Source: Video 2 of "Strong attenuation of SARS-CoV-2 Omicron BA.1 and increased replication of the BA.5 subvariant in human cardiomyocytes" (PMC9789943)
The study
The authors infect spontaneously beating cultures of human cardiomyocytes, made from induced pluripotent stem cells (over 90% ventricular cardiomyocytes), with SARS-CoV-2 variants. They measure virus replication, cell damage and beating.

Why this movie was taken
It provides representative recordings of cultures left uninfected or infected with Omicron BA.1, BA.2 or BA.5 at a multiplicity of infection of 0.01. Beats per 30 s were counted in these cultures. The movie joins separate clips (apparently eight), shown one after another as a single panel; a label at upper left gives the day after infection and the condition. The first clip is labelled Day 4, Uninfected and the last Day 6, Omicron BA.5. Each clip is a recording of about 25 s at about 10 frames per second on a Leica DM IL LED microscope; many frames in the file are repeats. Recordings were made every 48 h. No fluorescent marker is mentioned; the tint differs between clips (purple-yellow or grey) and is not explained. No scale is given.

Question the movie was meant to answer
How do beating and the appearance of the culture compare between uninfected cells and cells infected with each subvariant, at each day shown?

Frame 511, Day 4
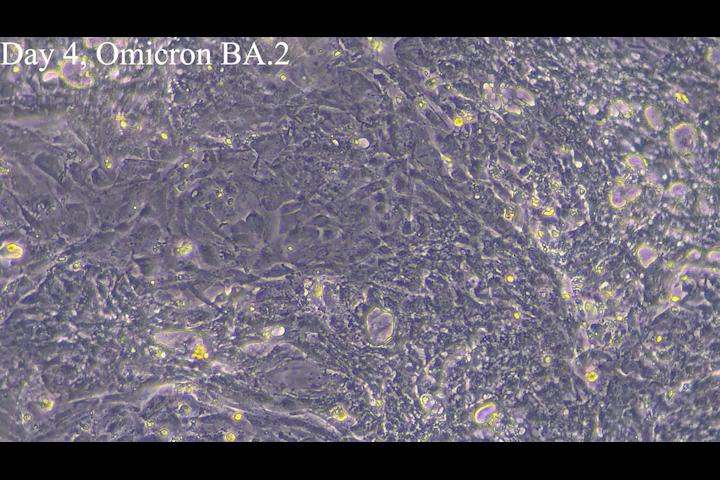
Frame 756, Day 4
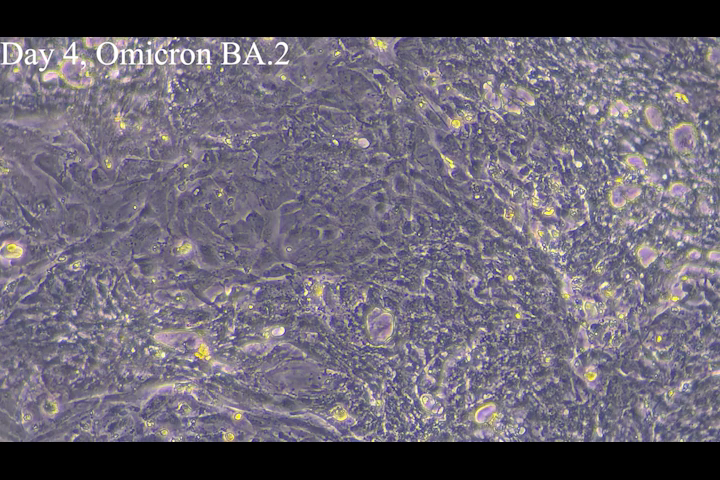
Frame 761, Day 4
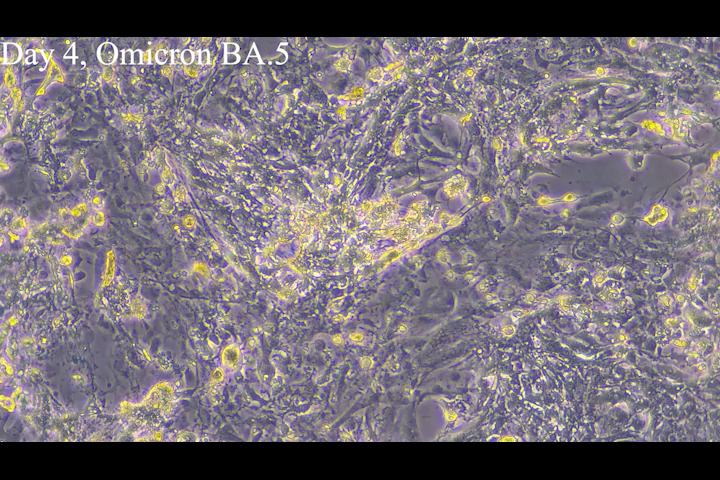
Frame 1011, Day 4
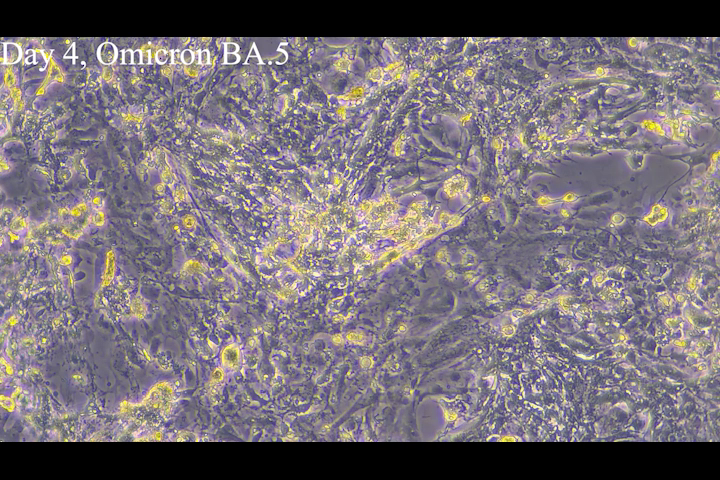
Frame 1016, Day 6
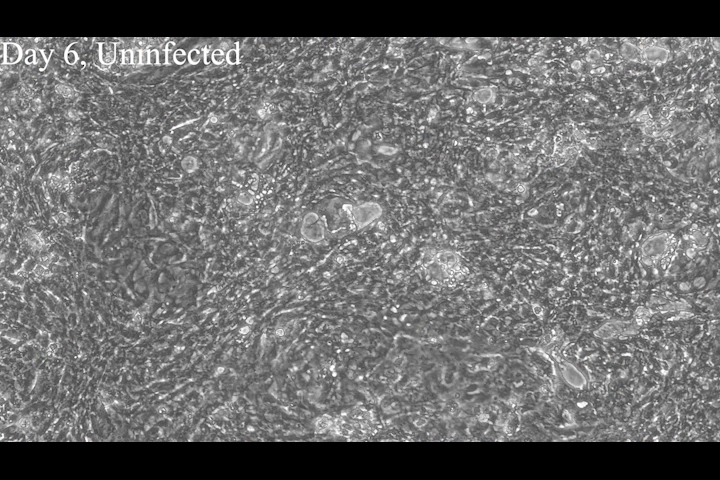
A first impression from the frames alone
Attached, cardiomyocyte-like tissue is silent at day 4, so beating may fail before cells are lost. Seen: much of the field is still covered by attached granular and elongated cells like those that contract in the other day 4 cultures, yet none shortens in about 25 s. Established: beating can stop through lost pacing, lost conduction, failed calcium release or damaged sarcomeres without cell death. Inference: functional arrest may come before detachment and may reach cells that are not yet dying, through lost coupling to a pacing site, early sarcomere damage or soluble signals. Limits: one field and no infection marker. A very slow rhythm could be missed in 25 s, although the slowest culture here beat every 4 s or less.

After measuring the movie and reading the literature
Infected heart-cell layer stands still while attached
Four days after infection with the BA.5 virus, a layer of heart muscle cells that still covers most of one filmed field shows no beating anywhere, but the movie cannot tell whether those cells are living and silenced or already dying.

What the movie cannot settle comes first. It has no viability dye, calcium signal, pacing or viral antigen, and no clip between days 2 and 4. Whether the still cells are alive, uninfected, or stopped before damage began is untested.

What is seen: in the single day 4 BA.5 clip, 0 of 934 textured tiles move in a beat-like way over about 25 s. The same test finds 714 of 965 in the uninfected culture, 775 of 972 in BA.1 and 719 of 916 in BA.2. The aligned cells at lower right and upper left, the central mass and the top are all silent. Beating from the BA.1 clip, grafted on at a tenth of its size, is recovered; local patches at 0.1 px are found only when beat times are known. The clip is live: it drifts, and a loose body shifts.

The layer still covers most of the field. Smooth gaps take 2.6%, near the 1.9% of beating BA.2 but above the 0.1-0.2% of BA.1 and uninfected. Bright rounded cells and bare patches show that damage has begun. Texture cannot separate muscle from debris: the wrecked day 6 BA.5 field is 90% textured. Silence is not special to BA.5: 7 of the 12 infected clips from day 4 on have no beat-like tile, whereas 5 of 5 uninfected clips beat.

The paper already plots the stop: Fig. 1h gives zero beats for BA.5 at day 4, three replicates, blinded counts, with viral RNA high. At the tenfold higher dose beating is back by day 8, so some cardiomyocytes probably outlast silence. At the dose filmed it never returns, which speaks against a reversible state here. Supplementary Fig. S9, which shows this experiment, could not be opened.

The nearest paper I opened reports electrical failure without extensive death in infected stem-cell cardiomyocytes and proposes gap junctions or soluble signals as routes to neighbours. Another counts regional silence on a grid. What is left as new is one BA.5 field with its motion measured.

My reading: direct infection has stopped contraction in attached, mostly living cells while dying proceeds alongside (inference, 50%); the tissue may already be dying (30%); silenced uninfected cells are less likely (12%). The observation holds for this clip; the interpretation is partly supported. Calcium imaging, pacing, a viability dye and antigen staining of one field from day 2 to day 4 would decide.

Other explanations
Probabilities are for the main state of the attached tissue and sum to 100% with the 50% above. 
(1) Already dead or dying, not yet detached: 30%. For: clumps and debris by day 6; no recovery at MOI 0.01. Against: recovery at MOI 0.1. Test needed: viability dye. 
(2) Living cells, many uninfected, silenced by lost pacing or conduction, or by soluble signals: 12%. For: conduction slows in published infected cultures; interleukins alone slow beating; in day 7 BA.1 a beating island sits beside still cells. Against: isolated patches of these cells usually pace themselves (established knowledge), yet 0 of 934 tiles twitch; RNA is high at day 4; the paper's cytokine panel does not include BA.5. Tests needed: antigen stain, pacing. 
(3) Non-myocyte tissue, or a slow or unrepresentative field: 6%. Against: purity about 90%, and blinded counts of zero in three replicates. 
(4) Frozen, duplicated or aliased clip: 2%. Against: drift, moving loose body, recovered injections.

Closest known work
Nearest, PMC7881699 (opened): beating rate, spike amplitude and conduction velocity of infected hPSC-cardiomyocytes fall 'even in the absence of extensive cell death'; beating stops at the highest MOI with signs of death at 48 h; twitch force falls from 72 h; spread of damage by gap junctions or soluble signals is proposed. Same: function fails in cells that remain, same bystander ideas. Different: not BA.5; electrodes and force instead of brightfield motion. Left as new: only a quantified BA.5 day 4 field with no motion. 
PMC8791272 (opened): beats on a 5x5 grid; infection lowers beating in some regions, with interleukins 9 of 25 squares stop, interleukins alone slow beating. Regional silence is the same; 48 h and not BA.5. 
PMC8128284 (opened): myofibril fragmentation without actively replicating virus, possible bystander effect; no BA.5. 
PMC11297708 (opened): Delta, BA.1, BA.2 compared; sarcomere, mitochondrial and apoptosis changes at 48 h; in the passages read no BA.5 infection. 
PMC9994677: abstract only, spike-driven fusion.

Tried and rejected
Global frame difference as a beat detector: mixed with compression changes; replaced by tile motion. Frozen or spliced clip: rejected. Hidden local twitch: one high spot is a loose drifting body, others lie on a nearly smooth gap; no common rhythm in the leading modes (11, 7, 7% of variance); 0 of 934 tiles pass. Texture as proof of intact tissue: rejected, debris-rich day 6 BA.5 is 90% textured and day 7 NL-02-2020 86%. Silence as special to BA.5 or to intact tissue: rejected; 7 of the 12 infected clips from day 4 on have no beat-like tile. The 5-tile cluster in day 10 NL-02-2020, used as a weak positive control, is not obvious by eye in four frames, so I do not lean on it. Supplementary CPE images: not viewable.

